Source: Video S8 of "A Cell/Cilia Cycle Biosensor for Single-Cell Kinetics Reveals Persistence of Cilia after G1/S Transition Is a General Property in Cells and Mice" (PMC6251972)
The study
The authors built a three-part fluorescent reporter, Arl13bCerulean-Fucci2a, that labels cilia and cell cycle stage together, and put it into NIH 3T3 cells and mice for live imaging.

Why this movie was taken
It applies the reporter to cultured adult mouse tissue. Bile ducts were isolated from 4-month-old R26Arl13b-Fucci2aR Tg/Tg mice (n = 3 animals), expanded as organoids and imaged in 50% growth/50% basal medium for 16 h, with one confocal stack every 20 min. No drug or wound is described. Red/pink nuclei: mCherry-hCdt1(30/120), G1 (or G0). Yellow nuclei: mVenus-hGem(1/110), S/G2/M. Cyan-blue: ARL13B-Cerulean, which marks cilia. There is no general cell-outline marker, so matching a cilium to its cell can be hard. The first and last frames show one full field; the caption says zoomed-in regions of interest are also shown, so views or times may repeat. The printed clock reads 0 min in the first frame and 960 min in the last. Scale bar 10 µm.

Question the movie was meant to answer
In individual organoid cells, how does the presence of a cilium relate to cell cycle stage and to cell division over time?

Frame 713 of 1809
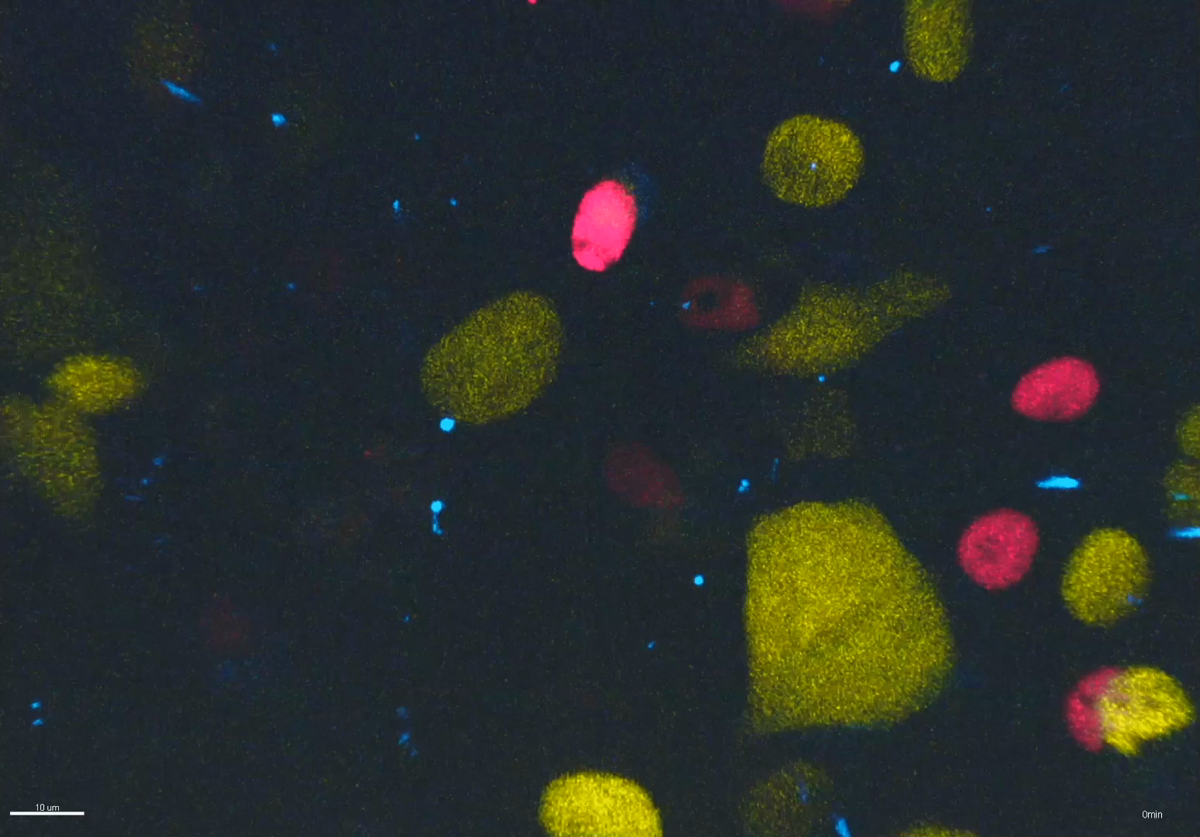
These bile duct organoids are made of cholangiocytes, epithelial cells that normally each project one primary cilium into the duct lumen to sense flow and bile composition. The cilium grows from the mother centriole, which the cell also needs for its spindle, so cycling cells generally resorb it before or around mitosis and rebuild it in the daughters. The reporter follows both processes: hCdt1 accumulates in G1/G0 and is destroyed as S phase begins, hGem accumulates through S/G2/M until APC/C destroys it at mitotic exit, and ARL13B marks the ciliary membrane. The movie asks when individual cells lose and regain cilia.

At 0 min the organoid is proliferating asynchronously, with hGem-positive nuclei scattered among hCdt1-positive ones. Dim hCdt1 nuclei could be in early G1 or out of focus. One hGem-positive cell carries signal across a polygonal area nearly 30 µm wide, probably because its nuclear envelope has broken down in mitosis, though a giant polyploid nucleus is possible. ARL13B forms rods about 5 µm long and compact spots, which may be short cilia or cilia seen end-on. A bright spot touches a large hGem-positive nucleus, suggesting that this cell keeps a cilium beyond G1, but without cell outlines its ownership is uncertain.

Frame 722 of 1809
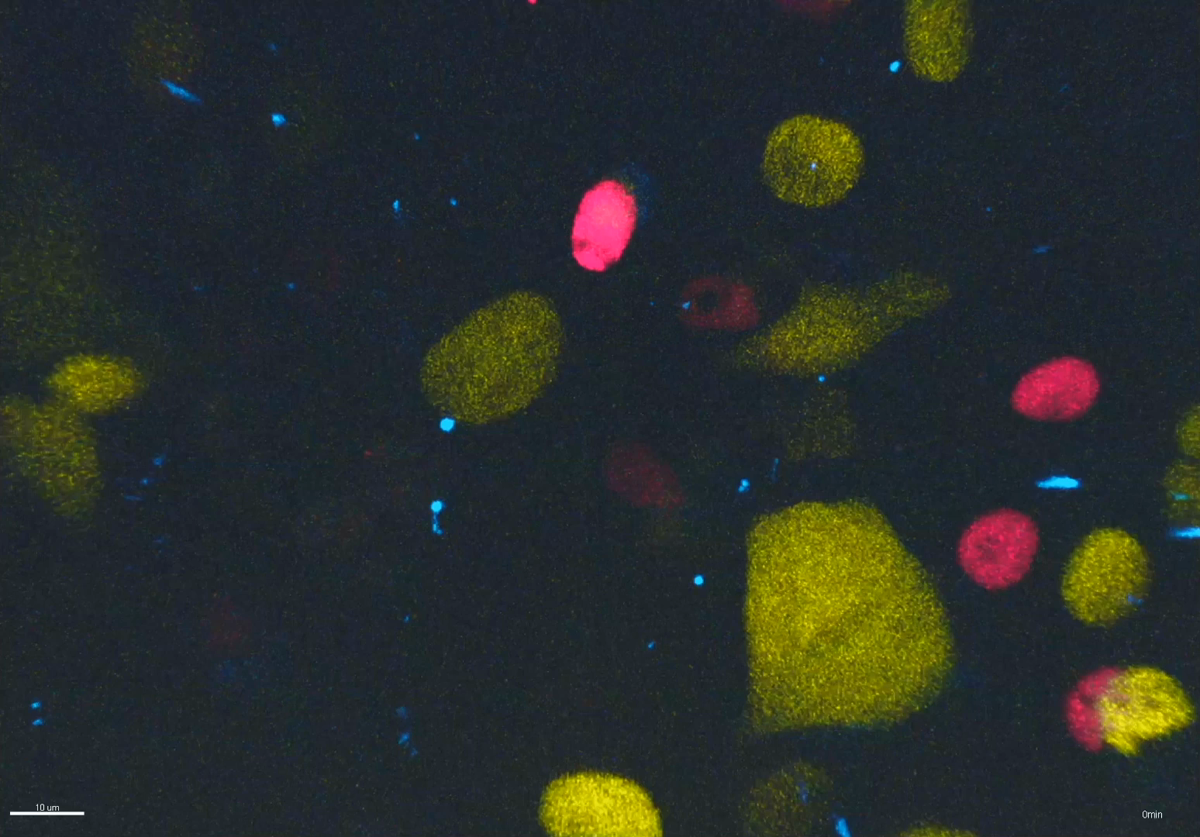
The organoid has not advanced biologically: the clock still reads 0 min, and every nucleus and cilium is unchanged, so this is the same time point held on screen. The stable hGem, hCdt1 and ARL13B signals therefore say nothing yet about how long a cell keeps its cilium or stays in a cell cycle phase.

The large hGem-positive cell does offer a further hint of mitosis. A faint darker band crosses its otherwise diffuse signal, perhaps where condensed chromosomes exclude the reporter, as a metaphase plate would. This is tentative, because there is no DNA marker. If the cell is in mitosis, it should divide and its daughters should lose hGem within the next few 20 min time points; a polyploid interphase nucleus would instead keep its hGem and its shape.

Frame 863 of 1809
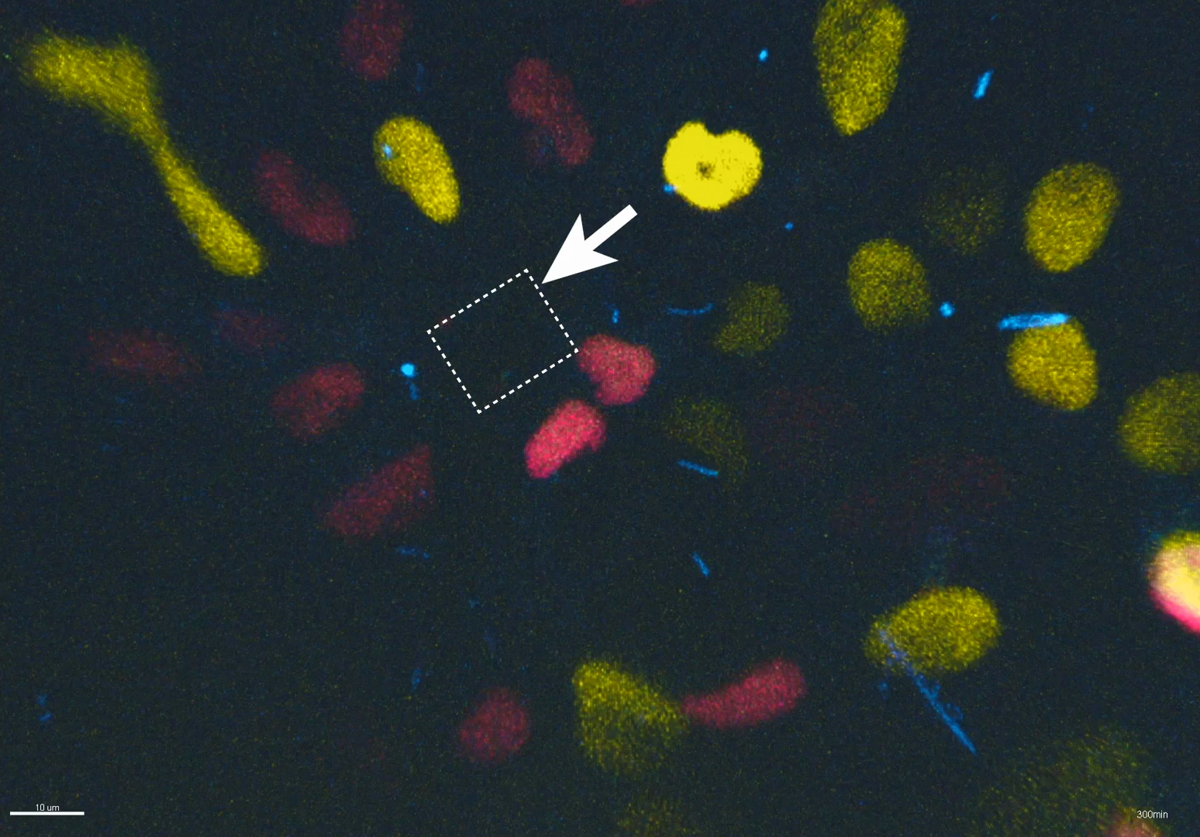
The arrowed cell appears to keep its cilium through S/G2, then lose it just before its nuclear envelope breaks down. This is the hGem-positive cell noted at the start; its bright ARL13B structure stays beside it, without shrinking, until 220 min and is gone at 240 min, while a neighbouring ARL13B structure persists. At 240 min hGem still fills a compact, sharp-edged oval about 18 µm across. By 260 to 280 min it is a faint haze reaching about 15 µm from the centre, as expected after envelope breakdown, and by 300 min it is gone, consistent with APC/C destroying it at mitotic exit. Such an abrupt loss resembles the whole-cilium shedding that predominates in cultured cells (PMC6699714), although no daughter nuclei are visible and movement out of focus could contribute.

Other cells cross from G1 into S. A nucleus with a dark central hole, possibly a nucleolus, passes from hCdt1 through double-positive to bright hGem with an ARL13B spot beside it throughout; a nucleus next to the arrowed cell and others at the organoid's far side follow later. Starting S phase therefore seems not to require cilium loss, if these cilia belong to these cells.

The giant cell's hGem still fills its whole outline at 20 min but is almost gone by 40 min, falling further than in other hGem nuclei. That favours mitotic exit, although every signal dims as the focus shifts.

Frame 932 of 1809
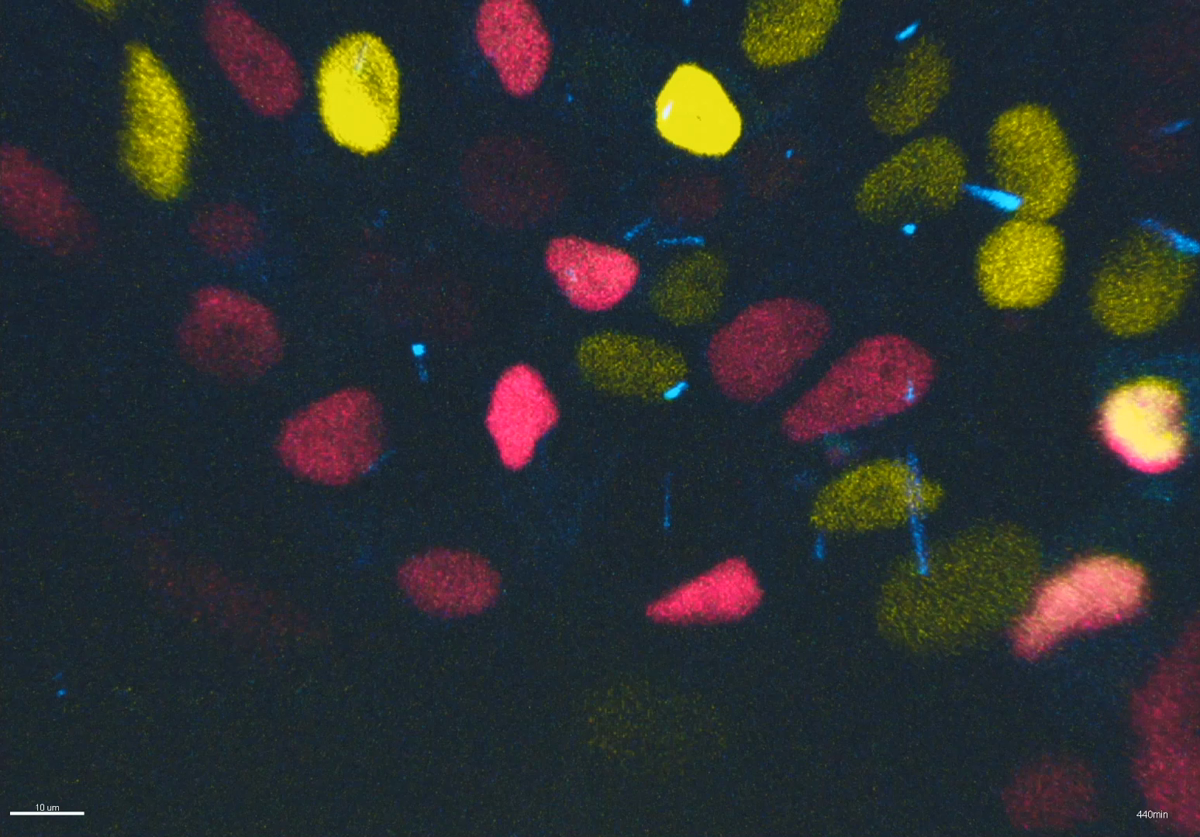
Another cell probably goes through mitosis. The hGem-positive cell touching an hCdt1-positive nucleus near the organoid's lower edge stays compact until about 380 min; by 400 min its hGem is spread faintly over a much broader area, as after nuclear envelope breakdown, and is gone by 440 min. Its hCdt1 neighbour and a separate, dim hGem nucleus nearby both stay in view, so drift is a weaker explanation. No cilium can be matched to it. Two very faint hCdt1 nuclei now flank the arrowed cell's former site, possibly its daughters entering G1.

An adjacent pair of hCdt1 nuclei also emerges from about 300 to 320 min near the giant cell's former site and brightens steadily. They may be its daughters, though the focus shifted too and several other hCdt1 nuclei brighten.

Cilia persist elsewhere in S/G2. Two bright hGem nuclei keep overlying ARL13B, the more peripheral one while its hGem rises, and a rod over 15 µm long swings beside another hGem nucleus. The dumbbell-shaped hGem signal pinches apart with its lobes still hGem-positive, favouring two overlapping S/G2 nuclei over division.

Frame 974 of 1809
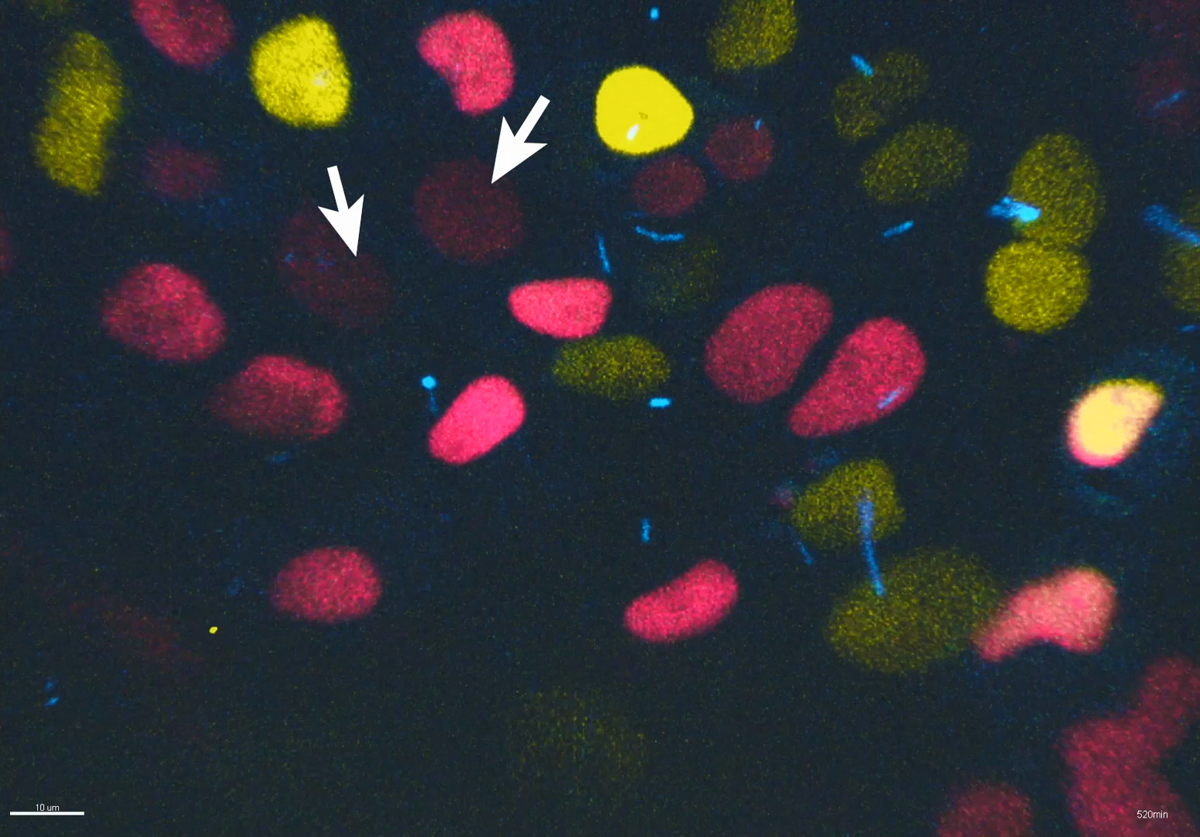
The arrowed cell's probable daughters are settling into G1. Both authors' arrows now point to the pair of faint hCdt1 nuclei flanking its former site, supporting that reading, and their hCdt1 rises slowly from 440 to 520 min with no hGem. That fits gradual reporter accumulation after mitotic exit, though focus could contribute because many hCdt1 nuclei brighten together. Neither daughter has a clear cilium more than three hours after the probable division. Faint ARL13B specks lie over the dimmer one, and the bright spot with a tail nearby cannot be assigned to either cell.

Elsewhere, the brightest hGem cell still carries ARL13B over its nucleus, extending the case for cilia in S/G2. Several hGem nuclei dim gradually without spreading, more like focal drift than mitotic exit. Two cells near the organoid's far side remain double-positive for these 80 min, probably because hCdt1(30/120) is cleared slowly at the G1/S transition.

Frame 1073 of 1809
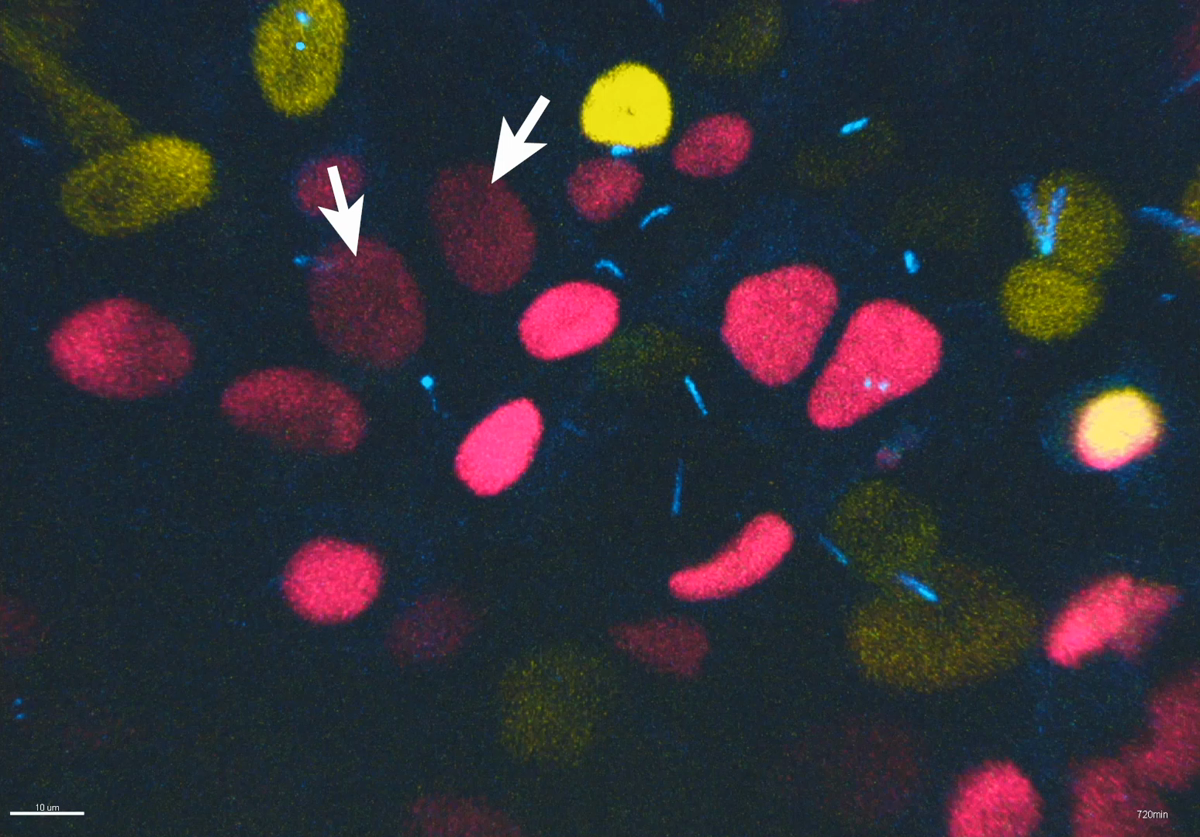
The arrowed pair continues through G1 as probable daughters: over 200 min their hCdt1 rises, no hGem appears, and the nuclei look larger. From about 640 min a short ARL13B structure lies at the edge of the dimmer nucleus, after only faint specks there before. This may be a cilium re-forming about six hours after the probable division, but a small hCdt1 nucleus nearby could own it.

The cell whose hGem dispersed near the organoid's lower edge may also have left daughters: two small hCdt1 nuclei emerge around its former site, one by about 580 min and one by about 640 min, and brighten without hGem. Drift into focus could also reveal them, and neither has a clear cilium.

S/G2 cells still appear ciliated. Over the two touching hGem nuclei, ARL13B opens into a V of two rods with nearly coincident bases, either one cilium from each cell or two on one cell. The long rod near the lower hGem pair swings and looks shorter, probably by reorienting, so apparent shortening need not mean resorption.

I earlier read both double-positive cells as crossing G1/S, but this now looks doubtful: one becomes mainly hCdt1-positive without visibly dividing, so overlap with another nucleus is possible, while the other stays double-positive throughout.

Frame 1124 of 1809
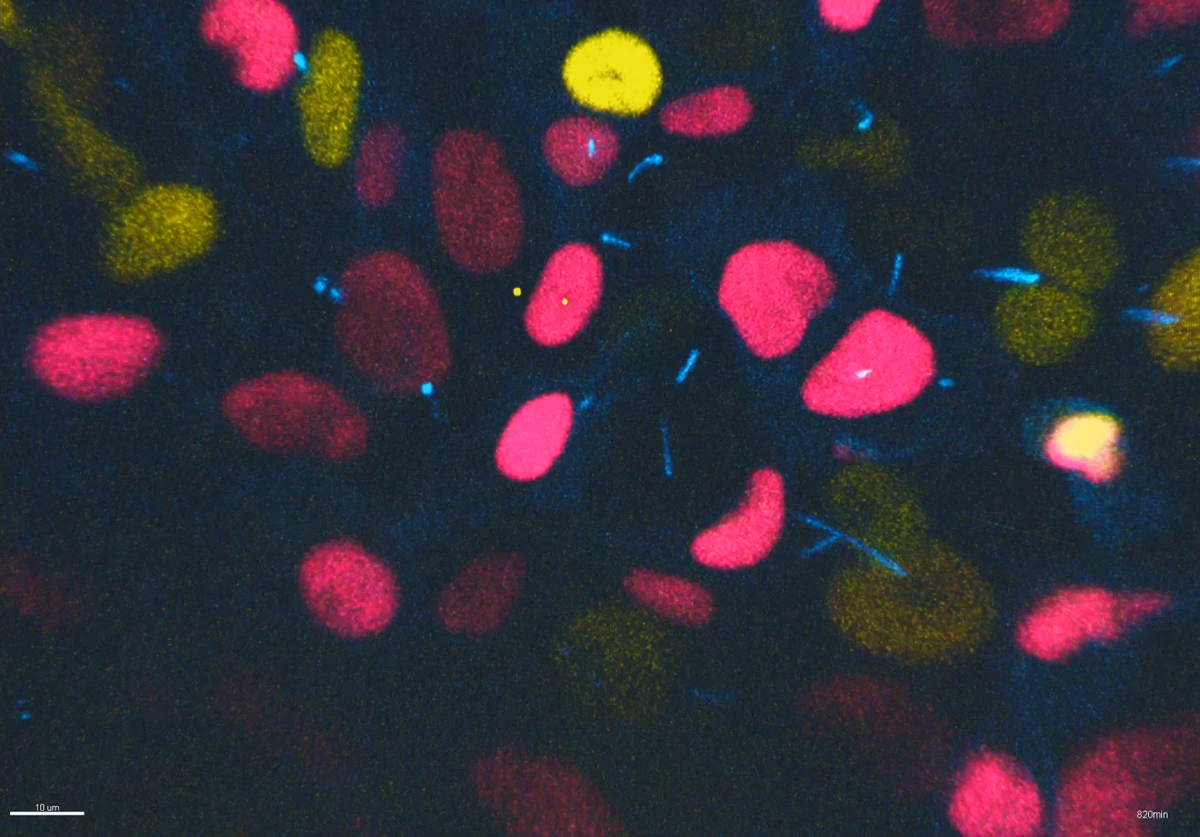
The arrowed pair stays in G1: over 100 min hCdt1 rises slightly and no hGem appears. The dimmer cell's claim to a cilium strengthens, because its nearby ARL13B brightens into compact spots and stays about 10 µm from its nuclear centre while the small hCdt1 nucleus moves away. That suggests a cilium re-forming late in G1, though outlines are still missing.

The evidence for cilia in S/G2 weakens in two cells. The ARL13B rod I assigned to the brightest hGem cell now lies over its hCdt1 neighbour, and the spots over the peripheral hGem nucleus end up between it and a newly visible hCdt1 nucleus, so G1 cells may own both.

The V of rods folds nearly into one line, and the rod at the lower hGem pair again spans about 16 µm, favouring reorientation over resorption. The persistent double-positive nucleus becomes irregular, its two signals offset amid ARL13B-channel haze; it may be a dying, autofluorescent cell or overlapping nuclei rather than a G1/S cell. No new division is visible.

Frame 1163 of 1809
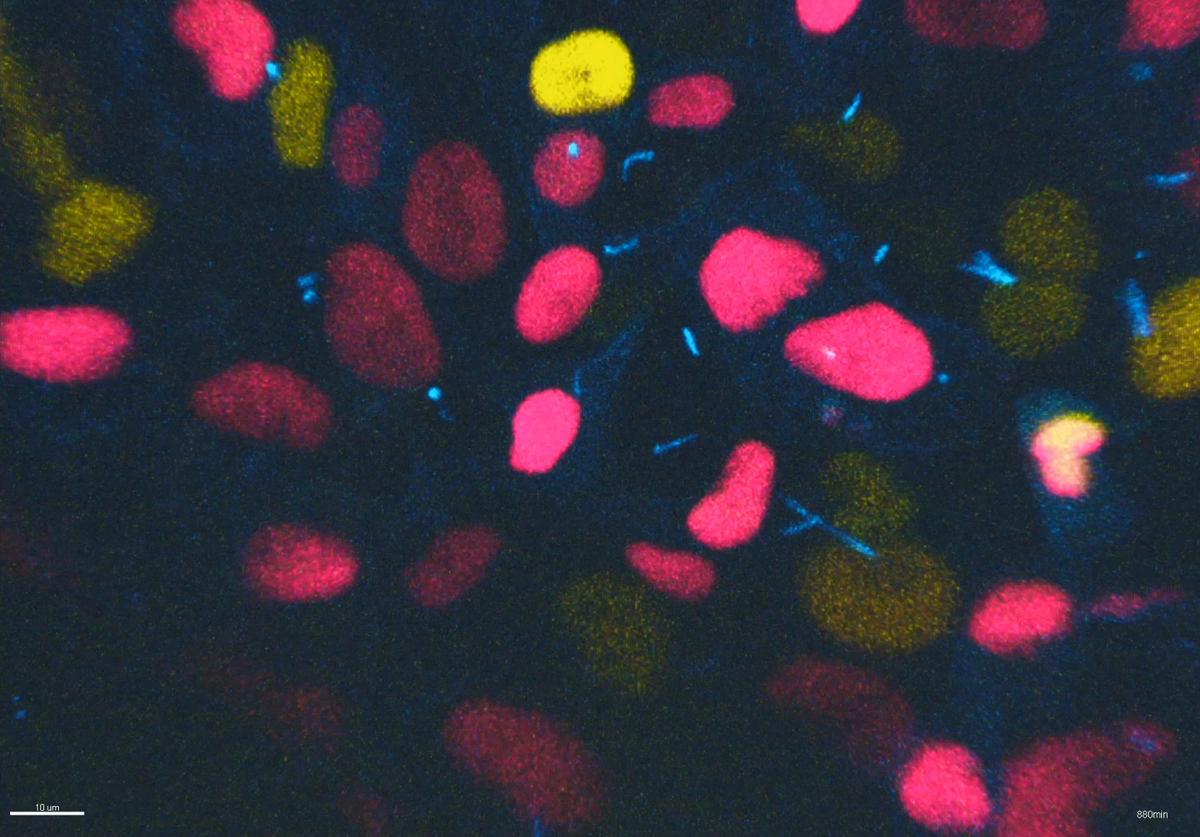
The organoid spends this hour without a visible division or a G1-to-S switch, while its cilia move much faster than its nuclei change phase. Between 820 and 880 min, one rod among the hCdt1 nuclei turns from nearly upright to nearly flat and a neighbouring rod reverses its tilt, probably because cilia are bent or carried by fluid and cell movement. ARL13B beside the two touching hGem nuclei fans out again from a shared base, favouring two cilia over one, though their owners remain unproven.

The arrowed pair stays in G1. The compact ARL13B spots keep their place beside the dimmer nucleus, modestly supporting a re-formed cilium there.

The persistent double-positive cell increasingly looks unhealthy: its small nuclear signal becomes two-lobed by 840 min, within a tapering ARL13B-channel haze. Nuclear fragmentation in a dying cell is plausible, but overlapping nuclei remain possible. Nearby, a tailed hCdt1 shape separates into a rounded nucleus and a thin streak, more likely overlapping nuclei drifting apart than division.

